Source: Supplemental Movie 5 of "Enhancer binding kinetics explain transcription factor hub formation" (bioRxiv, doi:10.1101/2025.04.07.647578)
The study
The authors use lattice light-sheet imaging of living Drosophila embryos to study local accumulations ("hubs") of the transcription factor Dorsal and how they relate in space and time to actively transcribed genes.

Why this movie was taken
It compares Dorsal at reporters of Dorsal target genes and of a non-target control in nuclear cycle 14 (nc14). Each of four panels is a 3D rendering of one nucleus: sog (top left) and hb (l) (top right), from the lateral surface; sna (bottom left) and hb (v) (bottom right), from the ventral surface. sna and sog are Dorsal targets; hb (hunchback) has no Dorsal binding sites. All reporters carry MS2 repeats and sit at the same genomic site. Gray is endogenously tagged Dorsal-mNeonGreen. The coloured circle marks the reporter position, tracked from MCP-mCherry (not shown) and interpolated when transcription is not visible. Cytoplasm is set to zero; contrast was adjusted separately for ventral and lateral nuclei, so brightness is not comparable between them. Volumes about 10 s apart; printed clock about 0.2 to 34.8 min. Scale bars 2 µm.

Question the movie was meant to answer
How is Dorsal distributed in the nucleus over time, and how does its signal at the circled site behave at each reporter?

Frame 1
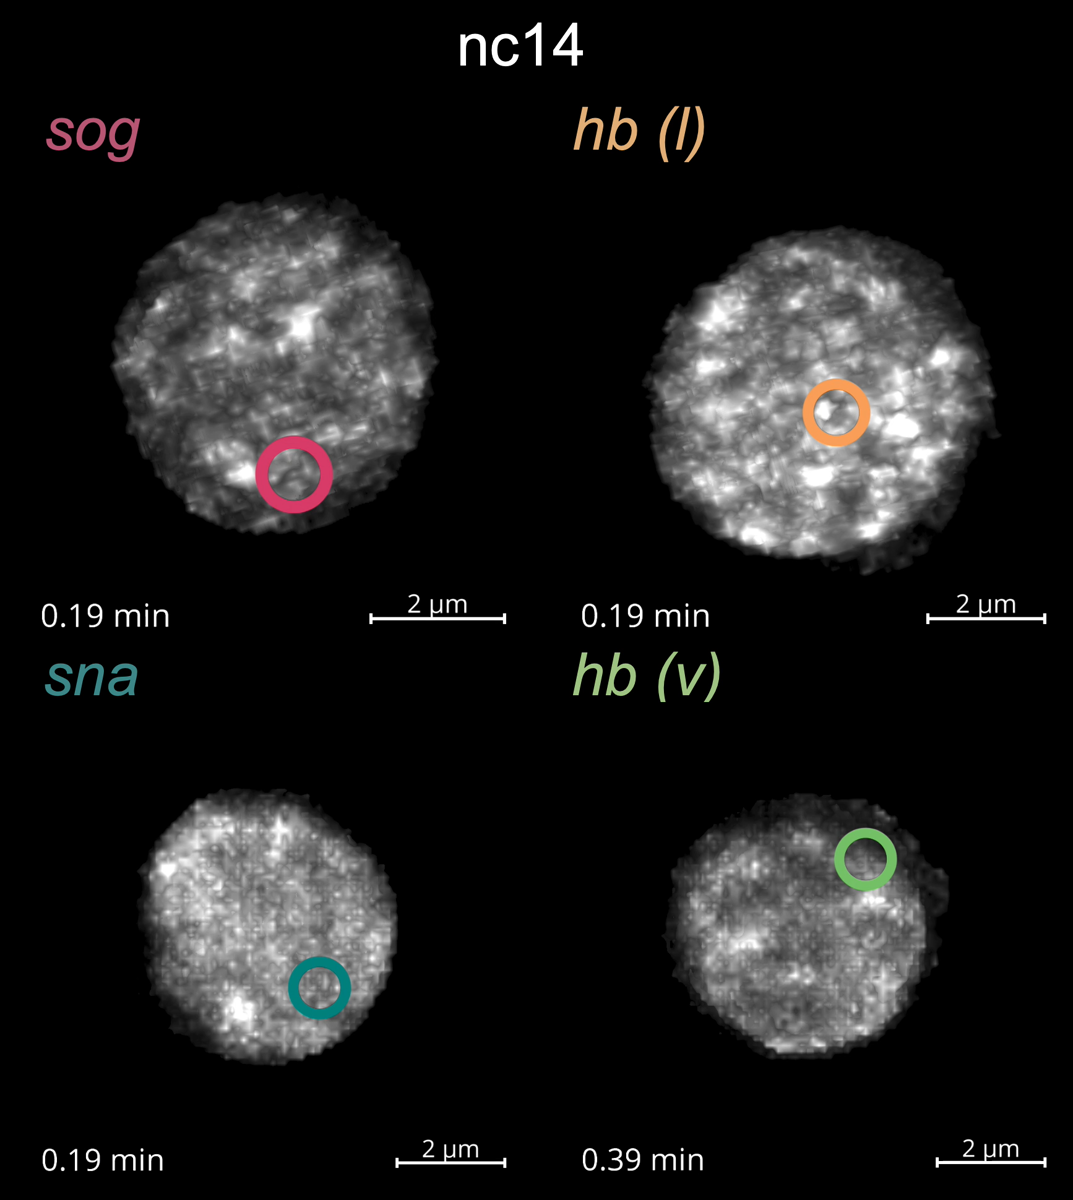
Each nucleus in this syncytial embryo reads its dorsoventral position through Dorsal, an NF-κB-family transcription factor. From other work, Toll signalling on the ventral side triggers destruction of the inhibitor Cactus, freeing Dorsal to enter nuclei; high nuclear Dorsal activates sna in the future mesoderm, while lower lateral levels suffice for sog [PMC11330768]. The experiment asks whether Dorsal gathers at its target reporters more than at hb, which lacks its binding sites but sits at the same genomic locus, so the hb nuclei show how often chance places Dorsal near a gene.

At the start of nc14, Dorsal is already inside all four nuclei, which are roughly round and about 4.9–5.7 µm across. It is unevenly spread, forming submicron patches separated by dimmer nucleoplasm, probably reflecting binding to accessible chromatin and exclusion from compact regions. No target-specific enrichment is evident: sog lies beside a bright patch, sna has no distinct focus, and hb (v) lies in a dim peripheral region. The non-target hb (l) actually has a bright spot within its circle, perhaps a chance encounter or signal overlapping in depth.

Transcription is not displayed here. A companion MCP recording of the sna nucleus shows no transcription spot yet, so that circle marks an interpolated position and a dim site says little about the gene itself.

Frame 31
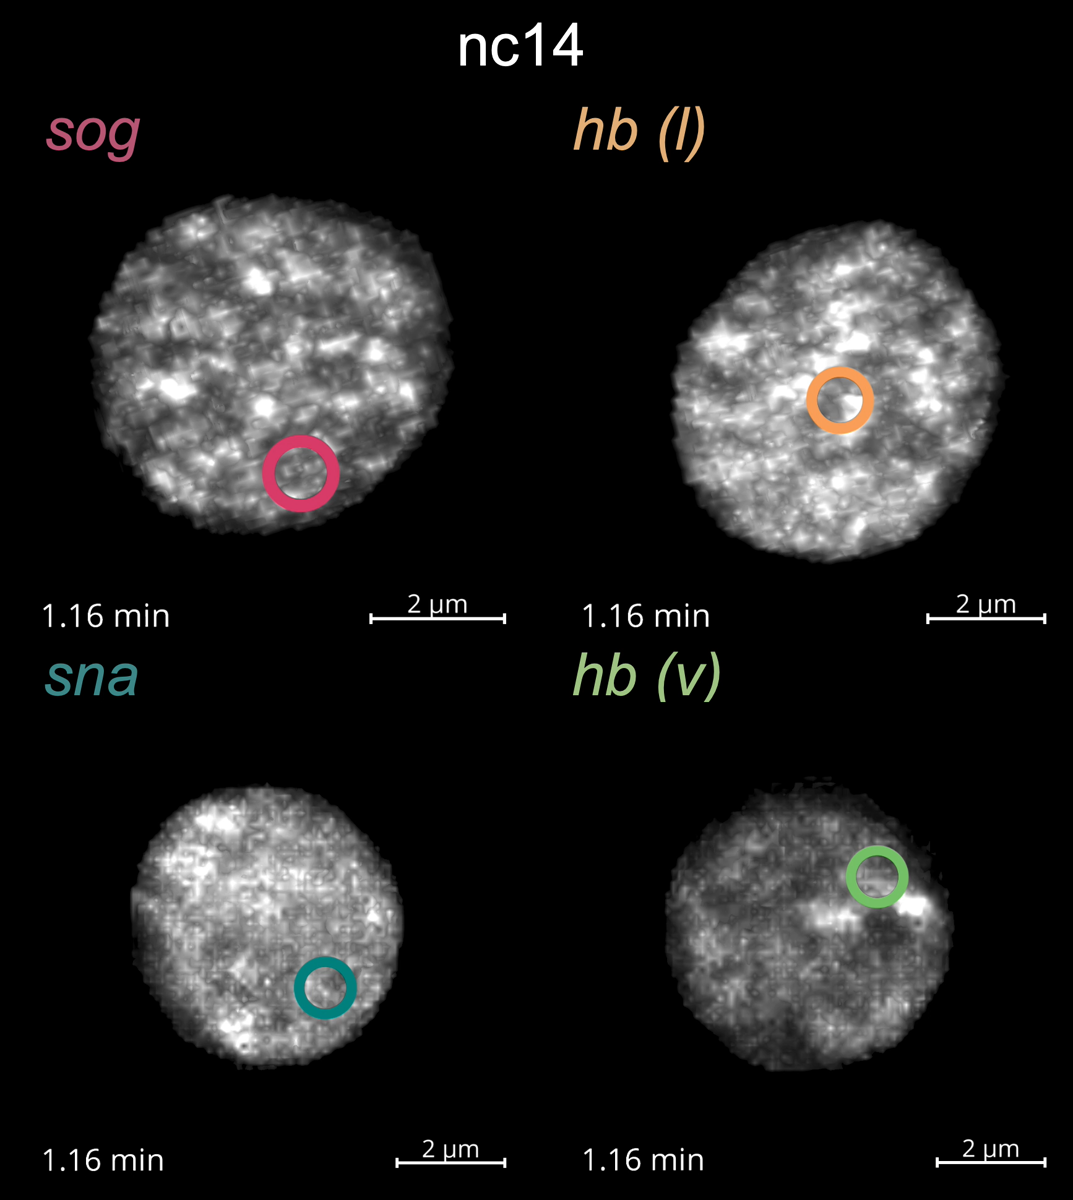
Dorsal continues to enter the sog nucleus over this first minute, whose typical nucleoplasmic signal rises by about a quarter, while its patches keep rearranging in every nucleus. In the lateral nuclei, volumes about 10 s apart resemble each other only weakly; in the ventral nuclei more of the pattern carries over. Bicoid and Zelda bind in this embryo for only seconds [PMC6307861], and if Dorsal behaves similarly these patches are clusters of exchanging molecules, though chromatin motion and nuclear rotation would also reshuffle them.

The hb (l) locus shows both behaviours. The spot within its circle is gone by 0.39 min, yet a large accumulation then appears on one side of it at 0.58 min and is seen there again at 0.97 min, reaching the edge of the site now. A Dorsal-rich neighbour can therefore stay near a non-target gene for tens of seconds. At hb (v), two intense accumulations have appeared next to the locus while the surrounding nucleoplasm looks dimmer, perhaps partly because of rendering; neither is centred on the reporter. The sog and sna sites show no lasting focus, so target-specific enrichment is still not evident.

The sog nucleus has widened from about 4.9 to 5.4 µm and sna slightly less, consistent with post-mitotic import and chromatin decondensation.

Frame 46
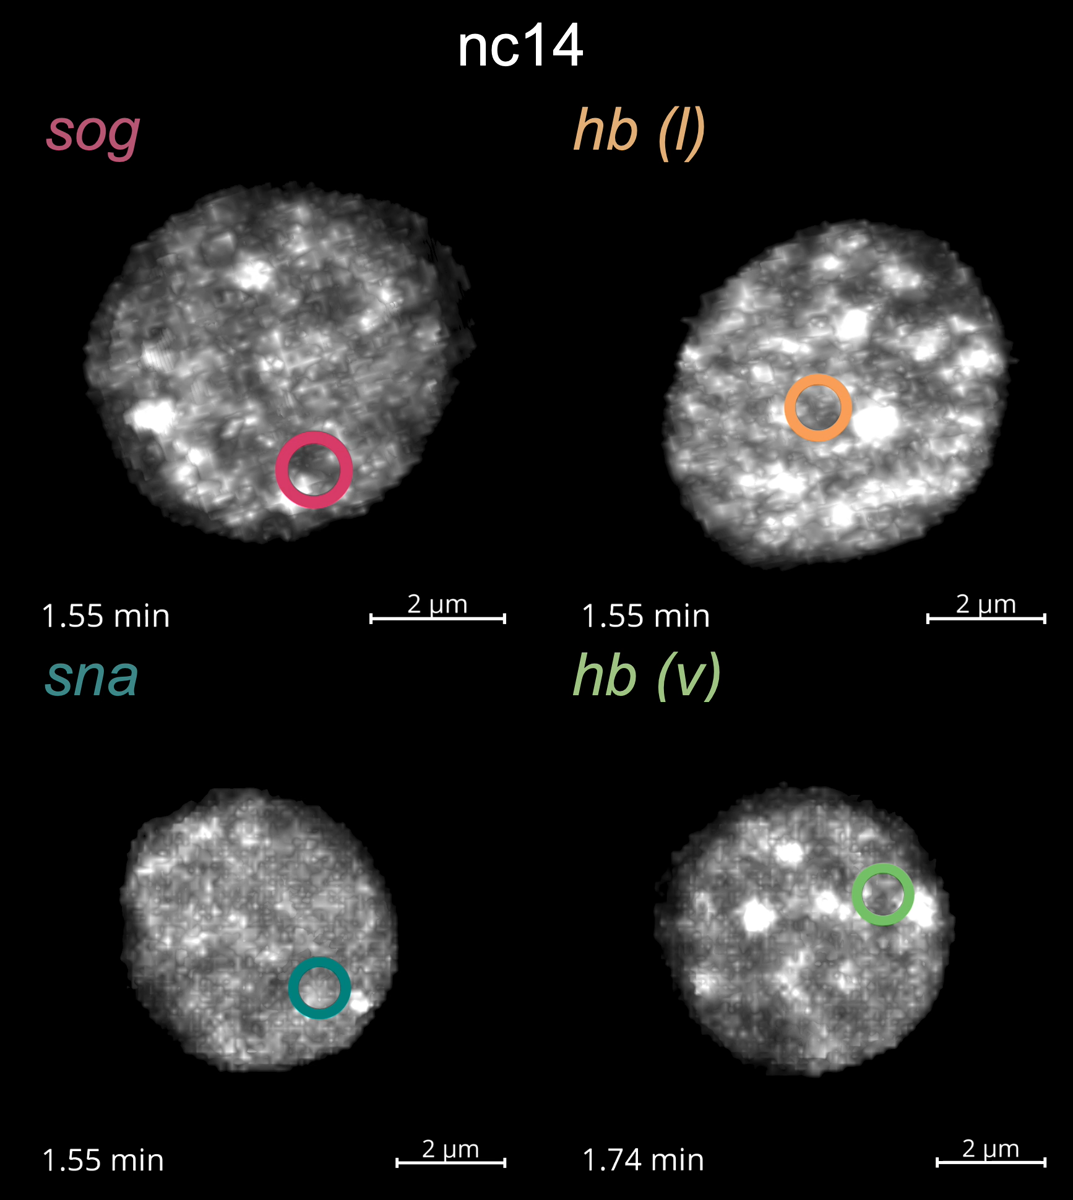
Dorsal gathers into fewer, larger accumulations in several nuclei, and some outlast several volumes. In the sog nucleus, two patches away from the reporter persist from 1.16 to 1.55 min, so only part of the pattern turns over between volumes. Molecules could still exchange within such patches, perhaps held by clusters of binding sites.

Beside hb (l), the neighbouring accumulation remains at 1.35 min and rounds up to roughly 0.7 µm by 1.55 min; the site itself has moderate signal at 1.35 min and is dim at 1.55 min. In the hb (v) nucleus, the two earlier accumulations fade by 1.35 min, but Dorsal then brightens within the hb (v) site itself before several compact foci form across the nucleus, some flanking the reporter. A non-target gene can therefore meet abundant Dorsal without Dorsal-binding sites, so neither proximity nor one bright volume shows recruitment.

At the targets, sna gains a small focus just outside its site toward the nuclear edge, and sog has signal along one margin around a dim centre. Neither yet shows lasting enrichment beyond the controls.

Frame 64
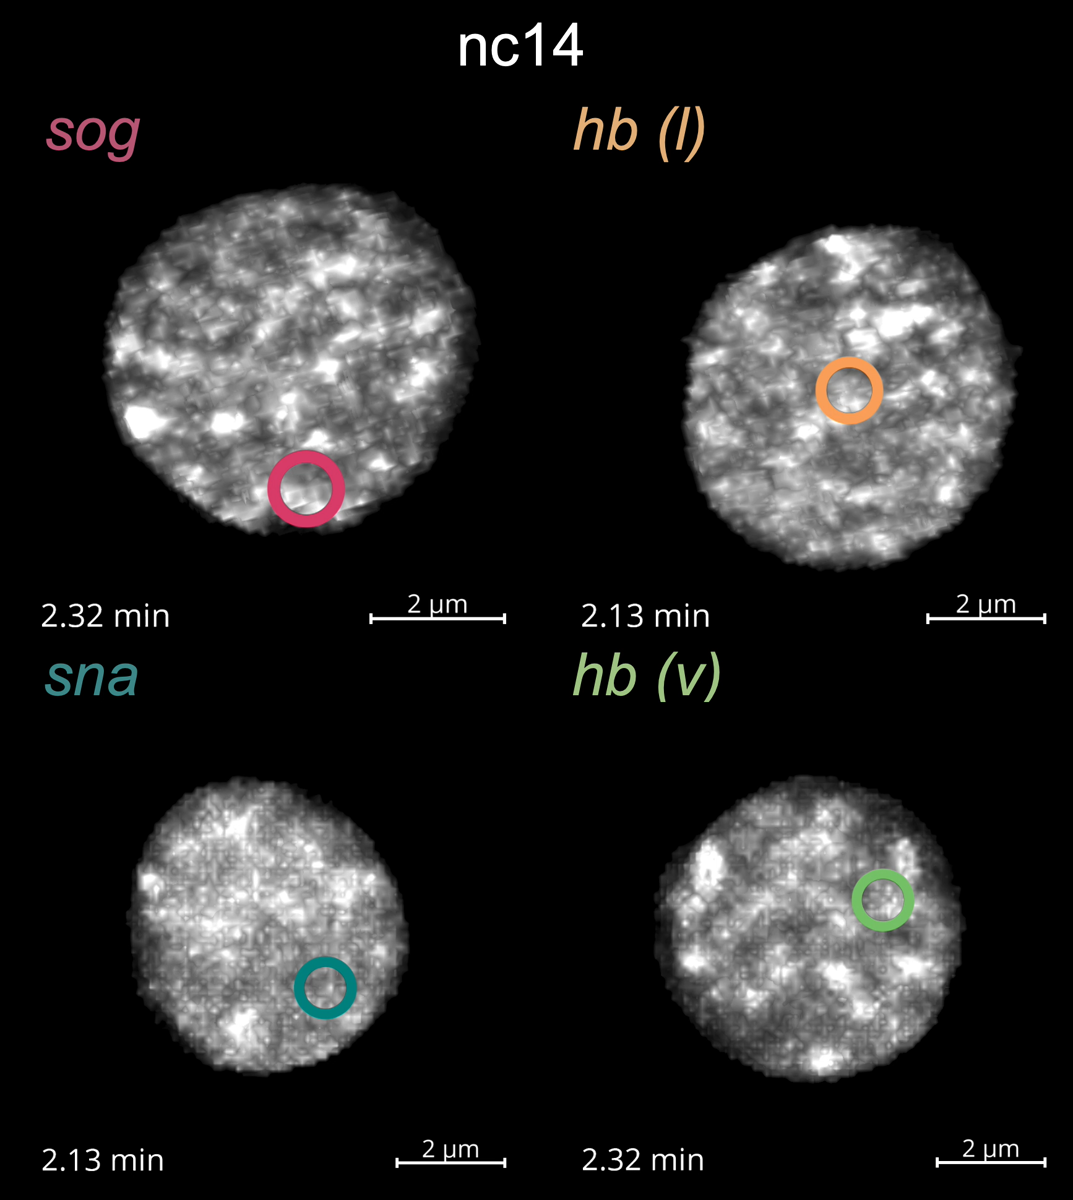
Dorsal forms its first compact focus at the sog reporter here. The site's dim centre fills in by 1.74 min and holds the focus at 1.94 min. By 2.13 min the bright signal lies toward the reporter's edge nearest the nuclear margin, and at 2.32 min only moderate signal remains. Dorsal may be binding the sog enhancer in a short burst, then dispersing.

The hb (l) control cautions against concluding that. Its site also fills with bright Dorsal at 1.74 min and stays moderately above the typical nucleoplasm through 2.32 min, as long as the sog visit, while the large accumulation beside it shrinks and disperses. This probably reflects a neighbouring patch meeting the gene or overlapping it in depth. With similar duration at target and control, one episode cannot establish specificity.

The sna site gains no focus, and the spot beside it disappears by 1.74 min. Around hb (v), foci reorganise while the site itself keeps diffuse, moderate signal. Away from the reporter in the sog nucleus, the marginal patch loses its form at 1.74 min before a similar one reappears, so its persistence was short-lived.

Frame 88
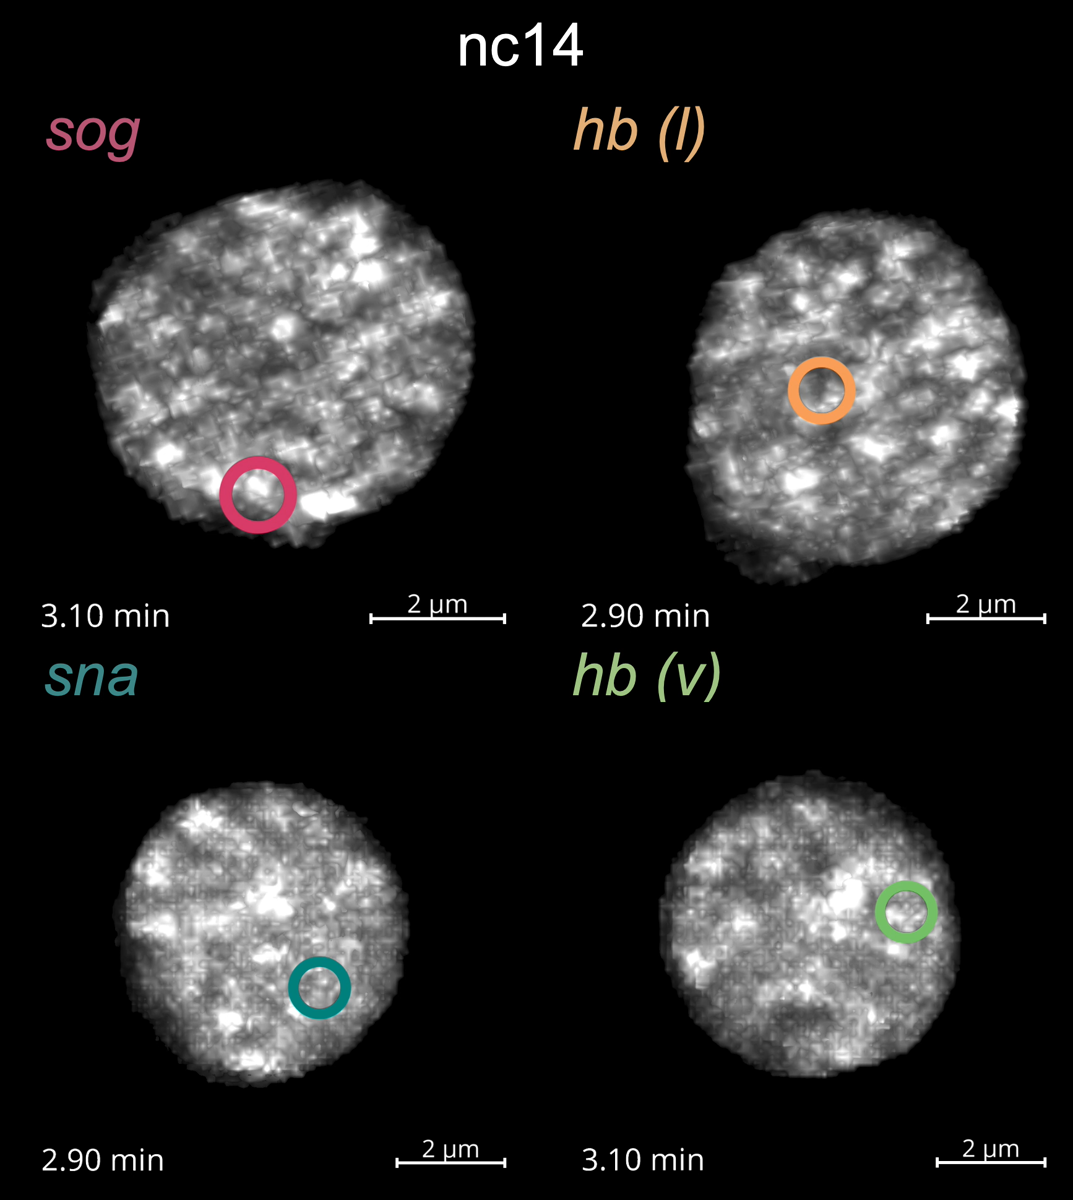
Dorsal returns repeatedly to the sog reporter, a pattern of intermittent occupancy. A compact focus fills part of the site at 2.52 min, is gone by 2.71 min, and signal rises there again at 2.90 and 3.10 min. Such on-off visits could come from clusters of Dorsal molecules binding and leaving the enhancer within tens of seconds. However, the reporter lies near the nuclear margin among other bright patches, so local chromatin motion or tracking error could also carry signal in and out.

The two controls differ. The hb (l) site dims by 2.71 min and by 2.90 min has signal mainly along one edge. The hb (v) site, by contrast, contains bright Dorsal at 2.52 min and fills at 2.71 min to a level as high as the sog focus, then keeps moderate signal at 3.10 min while a large accumulation sits beside it, toward the nuclear interior. Ventral nuclei hold more Dorsal, so overlap at a gene without Dorsal sites may simply be more frequent there.

At sna, Dorsal forms patches elsewhere in the nucleus by 2.90 min, but the locus stays near nucleoplasmic level. Recurrence therefore suggests recruitment at sog relative to its own lateral control, and is not yet conclusive.

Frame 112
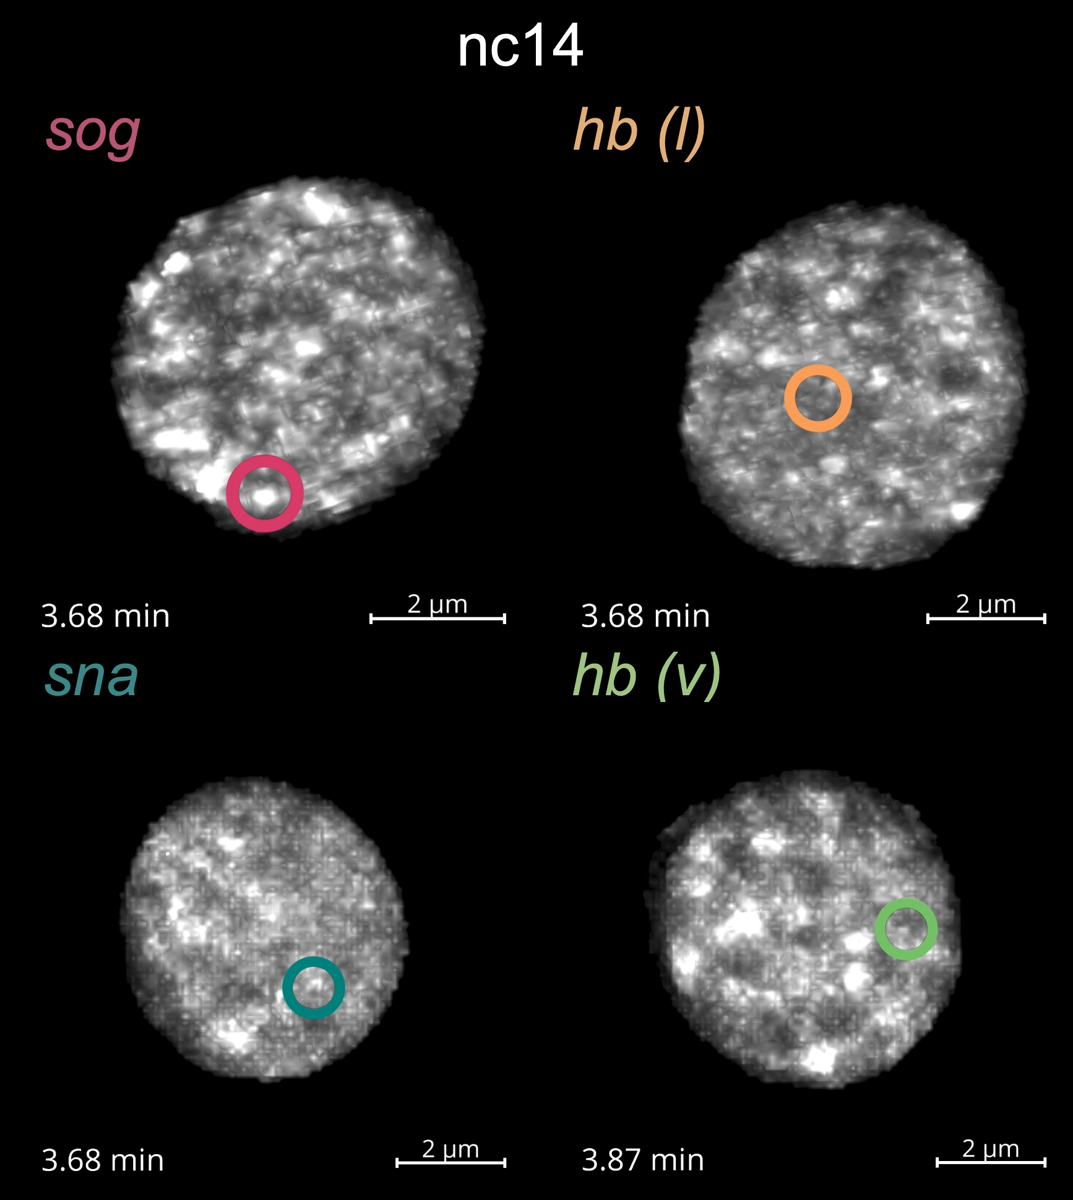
Dorsal continues its on-off visits to the sog reporter, now with larger foci. A large, bright focus fills the interior-facing half of the site at 3.29 min, is lost by 3.48 min, and a compact focus sits near the centre at 3.68 min. Loss and return within about 10 s each suggest that a cluster disperses and reforms on the enhancer, rather than one stable body staying put. Still, comparably bright patches elsewhere in this nucleus also rearrange between volumes, so chromatin movement past the site remains possible.

The lateral control strengthens the contrast: the hb (l) locus stays near or below nucleoplasmic level from 3.29 to 3.68 min. The ventral control does not: at 3.29 min hb (v) holds one of its strongest accumulations, covering much of the site, and it is bright again at 3.68 min before falling by 3.87 min with two foci just interior to it. Dorsal at a gene can thus be bright and repeated without Dorsal sites, at least where nuclear Dorsal is high.

Dorsal becomes more even across the sna nucleus by 3.48 min, and only weak signal appears at the gene at 3.68 min, too little to call recruitment.

